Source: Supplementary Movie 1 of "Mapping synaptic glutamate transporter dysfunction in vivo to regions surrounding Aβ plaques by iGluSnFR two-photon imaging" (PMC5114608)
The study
The authors image extracellular glutamate in the cortex of living mice, comparing APPPS1 mice (an Alzheimer's model that forms amyloid-β plaques) with wild-type mice, aged 5–6 months, and ask how glutamate signalling relates to plaques.

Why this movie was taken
It is part of the initial check, at low magnification, of the glutamate sensor's signal during sensory stimulation. A virus carrying iGluSnFR under the synapsin promoter (a fluorescent sensor, brighter when extracellular glutamate rises) was injected into the hindlimb area of somatosensory cortex. The head-fixed mouse is under about 1% isoflurane, and the hindlimb is tapped once by a piezo device (1 ms). A camera views the cortex through a cranial window (about 3.5 mm analysed); light from many cortical depths is combined. Single panel, false colours; no colour key is given, but blue is probably low and green or warmer colours higher. Camera resolution was 6.67 ms per frame, five trials averaged; the movie's own frame interval, stimulus frame, scale and the mouse's genotype are not stated.

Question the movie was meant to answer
Does the iGluSnFR signal change with hindlimb stimulation, and if so where and with what time course?

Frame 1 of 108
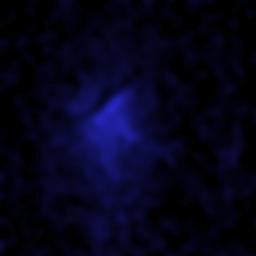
The system is the hindlimb area of somatosensory cortex in a living, lightly anaesthetised mouse. A tap on the hindlimb normally excites mechanoreceptors, whose signal travels through the dorsal column nuclei and thalamus to the opposite cortex. There, thalamic axons and then local excitatory neurons release glutamate, which diffuses briefly outside the synapse until transporters, mainly on astrocytes, remove it. Virus-infected neurons carry iGluSnFR on their outer membrane, so they report glutamate around them whatever cell released it. The experiment probes whether one tap raises this glutamate, where, and for how long. The signal pools many synapses and depths, so it reads population release, not single synapses.

In this first frame the cortex appears to be in a low-glutamate state, probably before the tap, though the stimulus time is not marked. The sensor signal is weak throughout, with a modest central patch fading into a nearly silent surround. That patch could be ongoing glutamate release, or simply where infected neurons are densest and sensor fluorescence is highest; one frame cannot separate these. The narrow dark band cutting sharply along one edge, with faint signal beyond it, is probably a surface blood vessel absorbing light rather than a boundary of release.

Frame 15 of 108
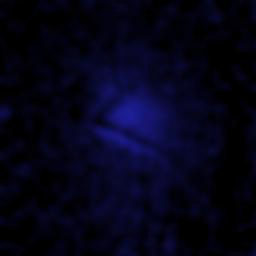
The cortex still shows no clear response to a tap, but its iGluSnFR signal is not simply flickering. The central patch fades over the first four frames, then swells smoothly for about eight frames to its strongest level shortly before this frame, still only about a quarter of the display range, and is now falling again toward or slightly below its starting level. So smooth a swell looks like a slow fluctuation rather than frame noise. It could be ongoing release from local neurons that five-trial averaging has not removed, or a slow change in light or blood absorption.

The bright and dark stripes probably reflect brain movement more than glutamate. They lie along two oblique lines, likely surface vessels, and swap sides or vanish within a few frames. A tissue edge shifting slightly against a reference image would do this, and heartbeat or breathing could drive the shift. This revises the earlier note: the dark band is not simply steady absorption by a vessel, though a vessel probably lies there. The patch's recurrence in one region fits dense sensor expression, so this interval serves as a baseline for judging any later response.

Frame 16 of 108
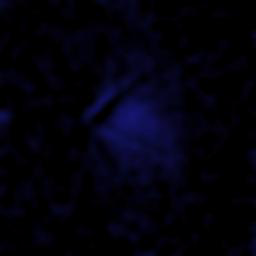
The cortex still shows no evoked glutamate release: the iGluSnFR signal in the central patch is about a third weaker than one frame ago, continuing the fall of the last few frames, and the surrounding cortex dims with it. The level is within the earlier fluctuations, and a fall shared across the field points to a common source, such as a small change in illumination or blood absorption, rather than local glutamate uptake alone.

The paired bright and dark stripes fade along one oblique line and appear along the other, supporting the idea of tissue movement, now probably in a different direction. Synaptic release is an unlikely cause: light from many depths scatters on its way out, so release by a population of neurons should look broad and smooth, not like a sharp bright edge beside a dark one. The patch itself stays in place, as expected if it marks where infected neurons are densest, though weak ongoing release there remains possible.

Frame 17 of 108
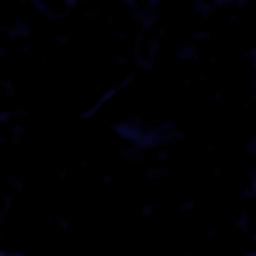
The cortex has dropped to its weakest overall iGluSnFR signal of these neighbouring frames: most of the central patch is gone, leaving a faint remnant along one margin. This is not an evoked response, which would raise glutamate.

The near-disappearance corrects my earlier reading of the patch as a static mark of dense infection, because sensor expression cannot vanish within a frame. The movie probably shows change relative to a baseline. Densely infected cortex would then stand out because its sensor signal fluctuates most, and falls below baseline would appear black.

A brief lull in spontaneous release, with transporters clearing what remains, could contribute, since cortical networks under isoflurane alternate between active and quiet periods. However, averaging five trials should blunt unsynchronised lulls, and illumination or blood changes could dim the field too. A thin bright line persists along the presumed vessel, as residual tissue movement would leave.

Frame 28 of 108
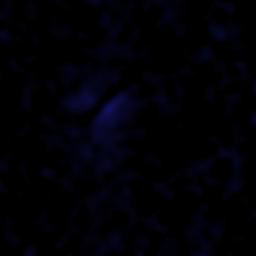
The cortex has gone from its quietest stretch so far to a faint renewed rise in the hindlimb area, which is far too weak to count as a response to the tap. The central iGluSnFR signal stayed below visible levels for about nine frames, then returned over the last two frames, first as a strip beside the vessel line and now on both sides of it. A synchronous volley from thalamus could begin this fast, because many terminals release together before transporters clear the glutamate. However, the patch is well below the earlier baseline swell, so spontaneous network activity or a recovery from a shared dip in light is at least as plausible, and the sharp edge along the vessel suggests that movement contributes.

The signal now lies on both sides of a dark vessel, where a few frames ago the vessel's line was brighter than the tissue beside it. Blood carries no sensor, so the gap probably does not divide two release sites. Continued strengthening and spread would favour an evoked response.

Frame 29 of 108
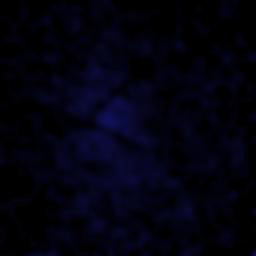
The hindlimb cortex now shows a wider but not stronger iGluSnFR signal, so only half of the pattern expected of an evoked response has appeared. Weak signal fills tissue beside the original patch that was almost silent one frame ago, while the patch's peak stays about the same. Thalamic input recruiting local excitatory neurons could spread release this way, with glutamate rising at many synapses rather than diffusing across the cortex, since transporters keep it close to its source. However, the distant surround also lifts slightly, which a shared change in illumination or blood absorption would explain, and the level remains within the baseline flicker.

The dark gap along one presumed vessel has partly filled, and another has opened along the crossing line. This corrects my last note: sensor-free blood alone cannot explain a gap that changes within a frame, so tissue movement around the vessels is more likely.

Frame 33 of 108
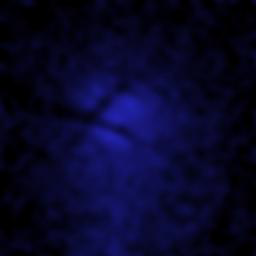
The hindlimb cortex now shows the most abrupt rise so far, the best candidate yet for the onset of evoked glutamate release, though not the highest level. Its iGluSnFR signal stayed weak and spread out for about three frames, then more than doubled at the core in the last frame, a bigger single-frame step than any before. The core still remains below the peak of the slow swell seen early in the movie, so it is the speed, not the brightness, that stands out. Such a step fits many terminals releasing nearly together, with thalamic input probably recruiting local excitatory neurons faster than transporters clear the glutamate. The rise is strongest around the junction of the presumed vessels and barely reaches the most distant cortex. A uniform change in illumination would not be this localised, but one frame cannot rule out a spontaneous event.

The branching dark lines persist while tissue on both sides brightens, so my last note dismissed vessels too strongly: sensor-free blood probably dilutes the signal there, with movement altering the contrast. Movement may also sharpen the bright strip beside one vessel, but not the broad rise.

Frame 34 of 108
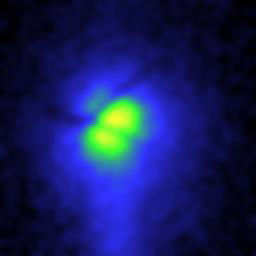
The hindlimb cortex is now releasing glutamate in a strong, synchronous burst, almost certainly the response to the tap. The iGluSnFR signal in the centre jumps about fourfold within one frame, to far above any earlier fluctuation. Five averaged trials would blunt unsynchronised spontaneous events, so a step this large implies timing locked to the stimulus. Last frame's rise, which I could not separate from spontaneous activity, was probably its onset. Thalamic terminals and the local excitatory neurons they recruit probably release faster than transporters can clear.

The burst has a compact core where the rise began, with two peaks and a weaker third patch parted by the presumed vessels. These are probably one active area partly masked by blood. Tissue brightens on both sides of the vessels, which movement alone would not produce. The weaker halo could reflect horizontal recruitment, scattered light or uneven sensor expression; simulations show that fluorescence from deep sources can spread over millimetres at the brain surface (PMC7647397). The straight band running from the core to one edge of the view is as narrow as the core and has no anatomical course, so camera readout smear is likelier than release. Whether release has peaked is not yet clear.

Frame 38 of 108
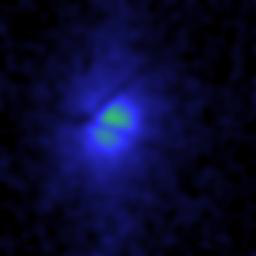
The hindlimb cortex has passed the peak of its glutamate response and is now clearing it. The iGluSnFR signal climbs for one more frame, reaching the top of the display range at one core peak, then falls in every frame since, to about 40% of that peak, which is still above anything seen before the burst. Release therefore seems brief: once the synchronous volley ends, probably helped by local inhibition and synaptic depression, astrocyte transporters outpace any remaining release. If frames are 6.67 ms apart, the core loses about 60% in 20 ms. In other work transporters clear synaptic glutamate within a few milliseconds, whereas iGluSnFR signals decay over roughly 20 to 100 ms, partly because the sensor itself holds glutamate (PMC7255799), so true clearance may be faster.

The two peaks keep their places and the halo falls in nearly the same proportion as the core, so release does not travel as a wave. The shrinking outline therefore mostly reflects an overall decline, as scattered light from one active area would give. The straight band lags on one side: it appeared first on one side of the core, extends to both by the peak and fades with the core. Camera readout of a rapidly changing bright spot would do this; horizontal recruitment would not be so straight.

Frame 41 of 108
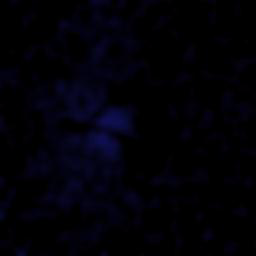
The hindlimb cortex has now cleared nearly all of the evoked glutamate. The iGluSnFR signal keeps falling in every frame and ends within the range of the fluctuations before the burst. Until the last frame, both peaks decline roughly exponentially, with a time constant near 18 ms if frames are 6.67 ms apart. That fits transporters, mainly on astrocytes, removing a pulse that is no longer being replenished, with the sensor's own glutamate binding probably stretching the tail; sustained local firing would have held a plateau. From onset to here the response lasts about 50 ms.

Both peaks fade in place and nearly together, supporting one active area divided by vessels. The last step is larger than that decay predicts and the distant cortex darkens too, so part of that drop is probably shared dimming rather than clearance. Cortex on one side of the core falls below the visible range with a sharp edge, more like vessel contrast or movement than inhibition of release.

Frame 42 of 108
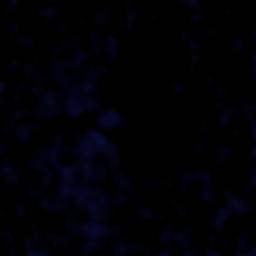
The hindlimb cortex has now lost almost all trace of the evoked glutamate pulse. iGluSnFR signal at both core sites drops again, leaving remnants hardly stronger than the faint patches scattered through the surrounding cortex. This is what uptake without renewed release should produce, and no second wave of release from local circuits is visible. Clearance may not account for the whole last step, because the level is within the baseline flicker and falls in shared dimming occurred before the tap.

Cortex on one side of the core stays below the visible range, and this dark zone now broadens well beyond the presumed vessels. That weakens my last explanation of vessel contrast or movement. Uneven dimming, perhaps from pulsing blood, is plausible; a brief inhibitory lull in ongoing release is possible but untested. A stimulus-driven blood flow increase usually takes hundreds of milliseconds, probably too slow here if frames are 6.67 ms apart.

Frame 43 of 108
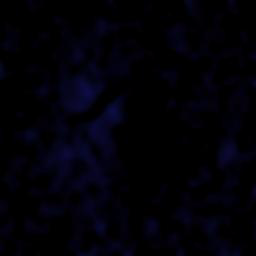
The hindlimb cortex has stopped losing signal, so clearance of the evoked glutamate pulse is probably essentially complete. Instead of falling again, the iGluSnFR signal recovers slightly on both sides of the presumed vessel at the old core. Scattered patches in distant cortex brighten too, and the change is no larger than the flicker before the tap, so this is not evidence of a second release. Transporters would not put glutamate back, so the rebound supports the suspicion that part of the last drop was shared dimming rather than uptake.

The dark gap at the core now follows an oblique vessel line more clearly, which movement or changing blood absorption could produce without any change in release. The dark zone beside the core persists but partly refills at one end. Lasting several frames makes it less like single-frame noise, yet a lull in ongoing release and uneven dimming still cannot be told apart.

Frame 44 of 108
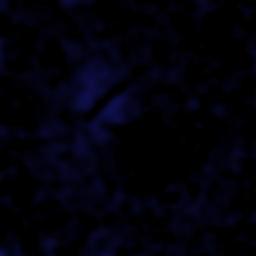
The hindlimb cortex stays near its pre-tap glutamate level, with neither further clearance nor a convincing second release. The iGluSnFR signal strengthens a little for a second frame, at the main core site and in tissue across the presumed vessel from it, while the other burst peak does not rise. The change is well within the earlier fluctuations, and faint patches in distant cortex strengthen slightly on average too, so a shared change in brightness explains it at least as well as release. The core may hold a small tail of residual glutamate, or its dense sensor expression may simply make any fluctuation larger there; the pre-tap patch in the same region favours the second.

The dark zone beside the core refills further at the end nearest the vessel but persists as a rounded area farther away. Synapses there could be releasing less than at baseline, for example under local inhibition, but a patchy change in blood absorption fits equally well, since this sensor's brightness alone cannot separate them.

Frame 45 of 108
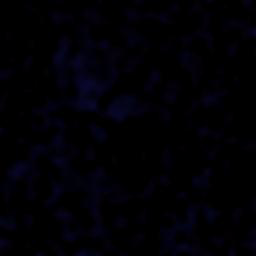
The hindlimb cortex shows no new glutamate event: the iGluSnFR signal dims at both old core sites and across the surrounding tissue together, toward the level of the quiet stretch before the tap. Uptake of a last residue at the core could contribute, but transporters clearing a local pulse would not also dim distant cortex, so a shared change in light or blood absorption is the likelier main cause. The slight recovery and this new dip now look like ordinary baseline fluctuation.

Only the main core site and tissue across the upper vessel line remain slightly visible; the second burst peak is now no brighter than the average surround. A lasting glutamate tail at that second site is therefore unlikely, and the faint signal at the first may just mark dense sensor expression. The dark gap between the remaining patches is shorter and less line-like, as movement or changing blood absorption could produce. The dark zone beside the core stands out less because its surroundings have fallen too, so this frame gives no added support for local inhibition there.

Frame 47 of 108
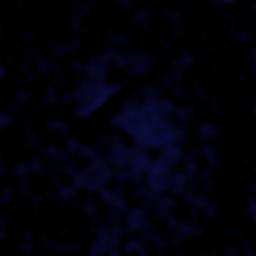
The hindlimb cortex first loses nearly all visible iGluSnFR signal, then regains a weak, broad one within a single frame, but this is not yet convincing second release. Both core sites almost vanish in the dip, so any lasting glutamate tail there must be very small. The rebound remains within the range of the pre-tap flicker and far below the evoked burst.

The strongest broad rise fills the formerly dark zone beside the core, while much of the distant cortex stays dark, so uniform brightening alone does not explain it. Spontaneous or late release from local circuits is possible, but five-trial averaging should blunt events not locked to the tap. The sharp bright strip against the dark vessel line suggests that tissue movement contributes. The zone's abrupt refilling weakens my earlier idea of a sustained inhibitory lull or slow blood change; densely infected tissue fluctuating around baseline, perhaps with movement, now seems likelier. Persistence over the next frames would favour release.

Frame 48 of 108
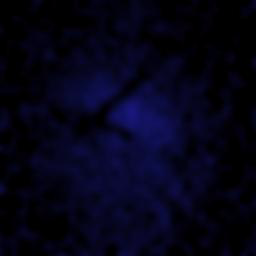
The hindlimb cortex strengthens its weak iGluSnFR signal for a second frame, making a small late glutamate release more plausible, though not established. The rise is now centred beside the vessel junction, at one of the evoked burst's core sites, with a weaker increase across the vessel. That pattern would fit local neurons, perhaps with renewed thalamic input, firing again as inhibition after the first volley wears off. In rat somatosensory cortex, activating axons from the higher-order thalamic nucleus POm gave a first depolarisation, then inhibition, then a lasting second one from about 150 ms, though under sedation and not under deeper anaesthesia (PMC6370338). The delay here, about 100 ms after onset if frames are 6.67 ms apart, is shorter but of that order.

The sharp strip along the vessel has softened into a broad patch, so movement now explains less of the rise than I suggested last frame. However, the surrounding cortex lifts slightly too, and the signal stays far below the evoked burst and within the pre-tap fluctuations. Shared brightening, amplified where infection is dense, therefore remains a real alternative.

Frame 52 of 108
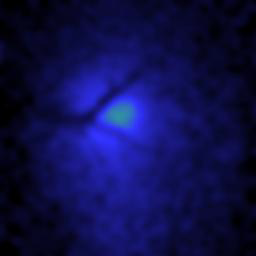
The hindlimb cortex is now releasing glutamate a second time, so the late release I called unestablished looks real. The iGluSnFR signal at the core site beside the vessel junction climbs in every frame and now clearly exceeds the pre-tap flicker. If frames are 6.67 ms apart, this comes about 120 ms after the first burst. The rise takes several frames where the first burst jumped in one, which suggests less synchronous firing, probably local excitatory circuits with returning thalamic input as inhibition wears off. Because five trials are averaged, the event is probably timed to the tap, though one large spontaneous event could contribute.

Tissue across both vessels brightens in place, so movement cannot explain the rise, and added blood would usually dim fluorescence. The surround also lifts widely, more so on one side of the core. Recruitment through horizontal connections could do this, but scattered light or shared brightening may add to it. Release has not visibly peaked.

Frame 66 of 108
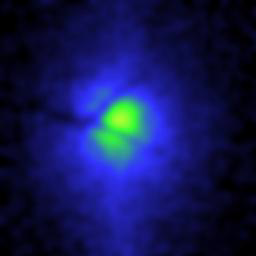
The hindlimb cortex has built its late glutamate release into a second strong response, through a stall and then a surge. The iGluSnFR signal at the core site holds, dips slightly, then rises steeply over about six frames before levelling off at roughly 60% of the first burst's maximum. Transporters cleared the first burst within a few frames, so a signal this long requires ongoing release. If frames are 6.67 ms apart, it is near its plateau about 220 ms after the first onset, late for a direct thalamic volley. Recurrent cortical and thalamocortical firing, perhaps a network active state triggered by the tap, is likelier. The stepwise climb may partly reflect averaging trials with different onset times.

Tissue across both vessels joins in as the core strengthens, reusing the first burst's sites, while the most distant cortex barely changes. Shared brightening, which I kept open last time, therefore cannot explain the surge. The straight band crossing the core returns along the same line, as camera smear from any bright core should.

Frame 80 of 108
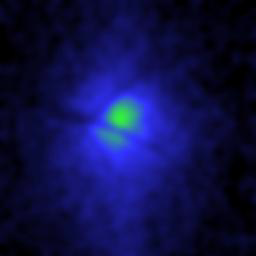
The hindlimb cortex is winding down its late glutamate release, much more slowly than it ended the first burst. The iGluSnFR signal at the core had not quite levelled off as I said: it rises slightly more, then declines for about nine frames, roughly 60 ms if frames are 6.67 ms apart, to about 70% of its late maximum, and then recovers a little. In the same time the first burst lost nearly all its signal, so neurons are probably still releasing glutamate as recurrent activity wanes, perhaps ending at different times across the averaged trials.

The surround does not follow the core exactly: for the first few frames of the decline, cortex beyond the core holds or still rises slightly. Release could be reaching more distant neurons late through horizontal connections, although shared brightening fits too. Both then fall together. The core site beside the vessel junction outlasts tissue across both vessels, whose weaker signal shrinks or drops below the core range. Uniform decay would also hide weaker sites first, so this need not mean release retreats inward. Increasing blood volume could begin to absorb light at this delay, exaggerating the decline. The latest small rebound follows a dip shared with the surround, so it is not clear evidence of renewed release.

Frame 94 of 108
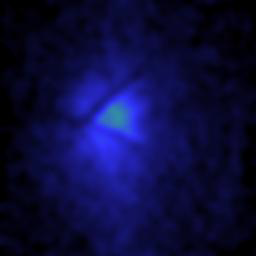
The hindlimb cortex keeps its late glutamate release going, waxing and waning rather than winding down smoothly. The iGluSnFR signal at the core site first rises slightly, drops by about a fifth over four frames, partly recovers for several frames, then falls again over the last two to the weakest level of this interval, still well above the pre-tap fluctuations. If frames are 6.67 ms apart, this is about 400 ms after the first onset. Transporters would have removed a single pulse long before, so recurrent cortical and thalamocortical firing probably still supplies glutamate.

The dip and recovery are proportionally largest in tissue flanking the core and across the upper vessel line, and small farther out, so uniform dimming is not the whole cause. Local waves of release, movement against the vessels or patchy blood absorption could each contribute. The flank's maxima are about eight or nine frames apart, near 17 per second, but so few cycles do not establish a rhythm.

The site across the lower vessel line falls below the core range, and the remaining core signal narrows to a wedge between the two vessel lines. The deeper vessel shadows could come from a delayed blood volume increase, but similar contrast came and went before the tap, so movement remains equally plausible.

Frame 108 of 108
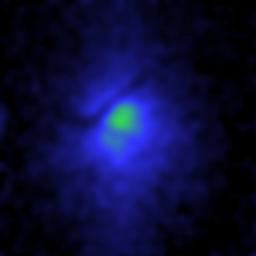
The hindlimb cortex does not finish winding down: its late glutamate signal dips sharply and then recovers as the movie ends. The iGluSnFR signal at the core site rises briefly, drops by about a third over three frames to the weakest level since the late response became established, then climbs over five frames to its strongest level of this interval, though only back to about where it stood before the last two declines. The dip darkens the surround even more in proportion, especially the tissue flanking the core, so shared dimming or movement probably deepens it. The final rise is strongest at the core and its flank and leaves the most distant cortex dark, so local release is plausible, but recovery from that dimming may supply part of it. Recurrent firing in waves could sustain release, although with five averaged trials, one large event could contribute.

The site across the lower vessel line rejoins at both rises, and that line largely fades, which weakens a steadily growing blood volume as its cause. If frames are 6.67 ms apart, glutamate remains elevated about 500 ms after the first, brief burst, so its return to baseline is not captured.

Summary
In this hindlimb cortex, a tap normally sends a volley through thalamus. Thalamic and local excitatory terminals then release glutamate, and mainly astrocytic transporters remove it. iGluSnFR on infected neurons reports the balance of release and uptake. Times here assume 6.67 ms per frame; 108 frames would then span 720 ms, the trial length published for another hindlimb imaging study at 150 Hz under 1% isoflurane (PMC6814845).

Before the burst the signal swells slowly, to about a quarter of the later peak (frame 12), then stays below the visible range (18–26). Movement, shared brightness changes or spontaneous release could each contribute. Release begins at frame 33, jumps at 34 and peaks at 35 in a compact core, divided by dark lines that are probably vessels. Core and halo fade in place and in proportion, with a time constant near 18 ms, into the baseline range by frame 41, about 50 ms after onset, as expected when uptake outpaces release.

After a quiet gap, the same core rises again from about frame 47, exceeds the earlier swell by 51 and peaks at 68, about 230 ms after onset, at roughly 60% of the first maximum. It then declines slowly and unevenly, dips sharply at 102–103 and recovers by frame 108, about 500 ms after onset. Recurrent cortical and thalamocortical firing probably sustains this late phase.

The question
The movie answers partly. Extracellular glutamate clearly changes: an abrupt, local iGluSnFR rise (frames 33–35) reaches more than four times the largest earlier fluctuation. Its size in a five-trial average makes stimulus locking very likely, but no tap is marked, so latency cannot be measured and causation is inferred. The location is clear relative to the window: one core beside the vessel junction with a weak halo, in the targeted hindlimb area. Uneven sensor expression and scattered light could shape that outline, and the straight band through the core is probably camera smear. The time course is brief rise and clearance (33–41), quiet (42–46), then slower, prolonged release (47–108). Its end is not captured. No genotype comparison is possible.

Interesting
First, the response has two phases at one site: a brief burst, then slower release after near-silence. Inhibition could end the first, with recurrent or thalamic rebound firing driving the second. In rat somatosensory cortex, input from the higher-order thalamic nucleus POm evokes a second depolarisation after about 150 ms that needs POm firing, under sedation but not deeper anaesthesia (PMC6370338). I am confident of the two phases, not the mechanism. Single trials, sham taps and thalamic silencing during the gap would test it.

Second, the late phase waxes and wanes, most strongly in tissue flanking the core, with maxima about nine frames (60 ms) apart. Rhythmic release is one reading; movement and blood pulsation are others, and the slow pre-tap swell shows that five averages do not remove every fluctuation. Confidence is high that the late signal persists, low that its waves are evoked release. Longer recordings with cortical electrodes and heartbeat, under isoflurane and awake, would help.

Third, cortex beside the core falls below the visible range after the burst (frames 41–45), then brightens at 47–48. Local inhibition might briefly reduce ongoing release there, but blood absorption or movement is equally plausible, so confidence is low. A glutamate-insensitive fluorescent control, reflectance imaging and inhibitory-neuron recordings could separate these.

